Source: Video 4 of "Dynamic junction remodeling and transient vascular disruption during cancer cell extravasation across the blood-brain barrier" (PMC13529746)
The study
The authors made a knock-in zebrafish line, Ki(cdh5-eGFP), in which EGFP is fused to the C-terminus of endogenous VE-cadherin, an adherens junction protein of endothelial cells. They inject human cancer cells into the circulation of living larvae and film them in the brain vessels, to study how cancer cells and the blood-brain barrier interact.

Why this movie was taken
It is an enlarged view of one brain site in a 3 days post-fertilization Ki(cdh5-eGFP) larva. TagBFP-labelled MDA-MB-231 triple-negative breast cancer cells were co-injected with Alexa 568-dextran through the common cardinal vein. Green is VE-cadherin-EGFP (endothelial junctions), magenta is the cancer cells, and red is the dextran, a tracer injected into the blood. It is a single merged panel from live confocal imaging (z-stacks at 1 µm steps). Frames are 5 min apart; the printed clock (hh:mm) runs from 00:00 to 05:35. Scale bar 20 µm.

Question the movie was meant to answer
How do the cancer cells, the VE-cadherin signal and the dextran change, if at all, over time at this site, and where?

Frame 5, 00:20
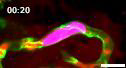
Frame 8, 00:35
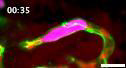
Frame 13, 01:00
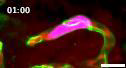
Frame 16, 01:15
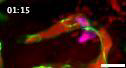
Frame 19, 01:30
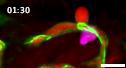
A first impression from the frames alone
After about an hour of slow wedging, the first tumour cell leaves the lumen in one 5 min step, together with a focal dextran burst. Seen: the rear keeps advancing while the front rounds up against the bend (00:50-01:10). At 01:15 the plug is gone, tumour pieces lie on both sides of the junction patch, dextran patches lie outside the wall and the vacated lumen is refilled. The notes record the bright tumour area falling from about 330 to 80 µm². Inference: content builds up behind a fixed front and is then released suddenly, which looks more like mechanical failure of wall or cell than slow diapedesis. All later first-cell material is dimmer than the second cell, so the cell may have ruptured and lost soluble TagBFP as it left. Whole-cell extravasation, fragmentation and loss downstream all remain possible.

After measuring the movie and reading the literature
Cancer cell leaves brain capillary within minutes, dimmer
In one zebrafish larva, a breast cancer cell that had been wedged at a brain capillary bend for about an hour moved out of the vessel between two frames five minutes apart; blood tracer leaked in the same interval, and the tumour material left in view was less than half as large and dimmer.

What cannot be tested comes first: without z-stacks, a membrane marker or a death dye, this projection cannot say whether wall or cell ruptured. What follows concerns one cell in one larva.

A tumour cell stuck in a brain capillary can stay, move on or get out. This one got out fast. From 00:45 to 01:10 its rear advanced roughly 9 µm while its front crept about 5 µm at the bend. Between 01:10 and 01:15 the plug vanished: bright area went from 346 to 114 µm² in two pieces, then about 160 µm² in one body on the concave side of the junction line. Distant junctions in the full-field movie of the same event were unchanged, so this is not an imaging glitch.

Tracer leaked in the same interval. The lumen beyond the bend filled, and a cloud produced the largest red jump of 67 intervals in the full field. Red 55 µm away rose from 61 to 117 and was back to baseline within about 20 minutes, with no earlier rise. But the patches nearest the bend fell, so 'focal' is not shown and a neighbouring vessel is possible. Dextran clouds accompany the exits in both other extravasation movies.

The odd part is lost tumour signal: 62-71%, not recovered before the second cell arrived. Brightness held in 2 of 2 comparison exits, which were of other cell lines. Against reading much into this, sudden losses of more than half the local signal occur in 16 of 142 large-object intervals in this larva, and edges softened by about 20%, as a change in depth would give. A dim object appearing contralaterally in the same frame is no evidence for a shed piece: new objects appear in 15 of 67 intervals.

Lysis is unlikely. The remnant's brightness was steady for half an hour, and it moved about 6 µm when the junction signal moved about 2. Content did not visibly build up behind the front; projected area slightly fell.

The source paper describes local VE-cadherin loss, exit through junctions with dextran leakage, condensation, repair and passage of another cell, but not the step time or lost signal. Its figure images could not be opened. The nearest outside result is fragment shedding in microfluidic capillary bifurcations.

Verdict: the abrupt exit with leak is real and essentially published. Wall opening is supported, its mechanical cause is untested, cell rupture is not supported, and partial cell loss is a weak open lead.

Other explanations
(1) Part of the cell pinched off and was carried away, the rest exited (about 15%). For: two pieces in 1 frame, 62-71% apparent loss, no dimming in 2 of 2 comparison movies. A new dim object appears contralaterally in the same frame, but against this, new objects appear in 15 of 67 frame intervals (22%), so the coincidence is uninformative; no fragment is seen leaving.
(2) Depth, orientation or clipping explains the loss (part of the best explanation). For: edge gradient/peak falls 0.338 to 0.27; in Video6 projected area fell 425 to about 290 µm² with unchanged mean. Against: the vessel is in focus; orientation alone did not dim the Video6 cell.
(3) Membrane rupture with loss of soluble TagBFP (about 8%). For: dimming. Against: stable plateau and later movement.
(4) Most of the cell swept downstream, remnant left (about 10%). For: sudden departures are common here (16 of 142 intervals). Against: no bright new object downstream in the difference maps, though it could have left the field.
(5) Dextran from a neighbouring vessel (about 20%, independent of 1-4). For: cloud centre 55-80 µm away, near patches fell. Against: same 5 min interval, red specks towards the bend, similar clouds in 2 of 2 other exits.
(6) Imaging artefact (<3%): full-field controls flat.

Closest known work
PMC13529746 (opened): same event, exit with transient leakage; what is left beyond it is only the measured step time and the lost signal. PMC12376581 (opened, keyword passages), nearest outside result: tumour cells including triple-negative breast cancer shed nucleus-free fragments in microfluidic capillary bifurcations, losing 3-61% of volume (mean 21%), and it states shedding was seen in vivo before. Same: constricted tumour cell apparently losing material. Differs: in vitro, inside the channel, no exit or leak. PMC4277486 (opened, keyword passages): zebrafish tail vessels, invasion-type and endothelial-covering extravasation of HeLa emboli; no burst or signal loss in the passages read. PMC10561694 (opened, keyword search without a match). PMC11042361, PMC8222393, PMC8495265, PMC12402161, PMC7782506: search listing only, not opened. In vivo lung fragment work, recalled from memory, was searched for and not found.

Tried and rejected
Display or acquisition artefact: full-field controls flat. Dextran rising before exit: none at distant patches. Same-frame contralateral object as the lost piece: uninformative, base rate 15 of 67. Abruptness alone as a mark of bursting: rejected, 16 of 142 intervals show a similar loss. Drift as the cause of remnant movement: rejected in y; x drift of about 5 px does exist. Photobleaching: single-frame step, second cell later saturated. Lumen distension from widths: too noisy. Literature searches for rupture, fragmentation and brain extravasation.

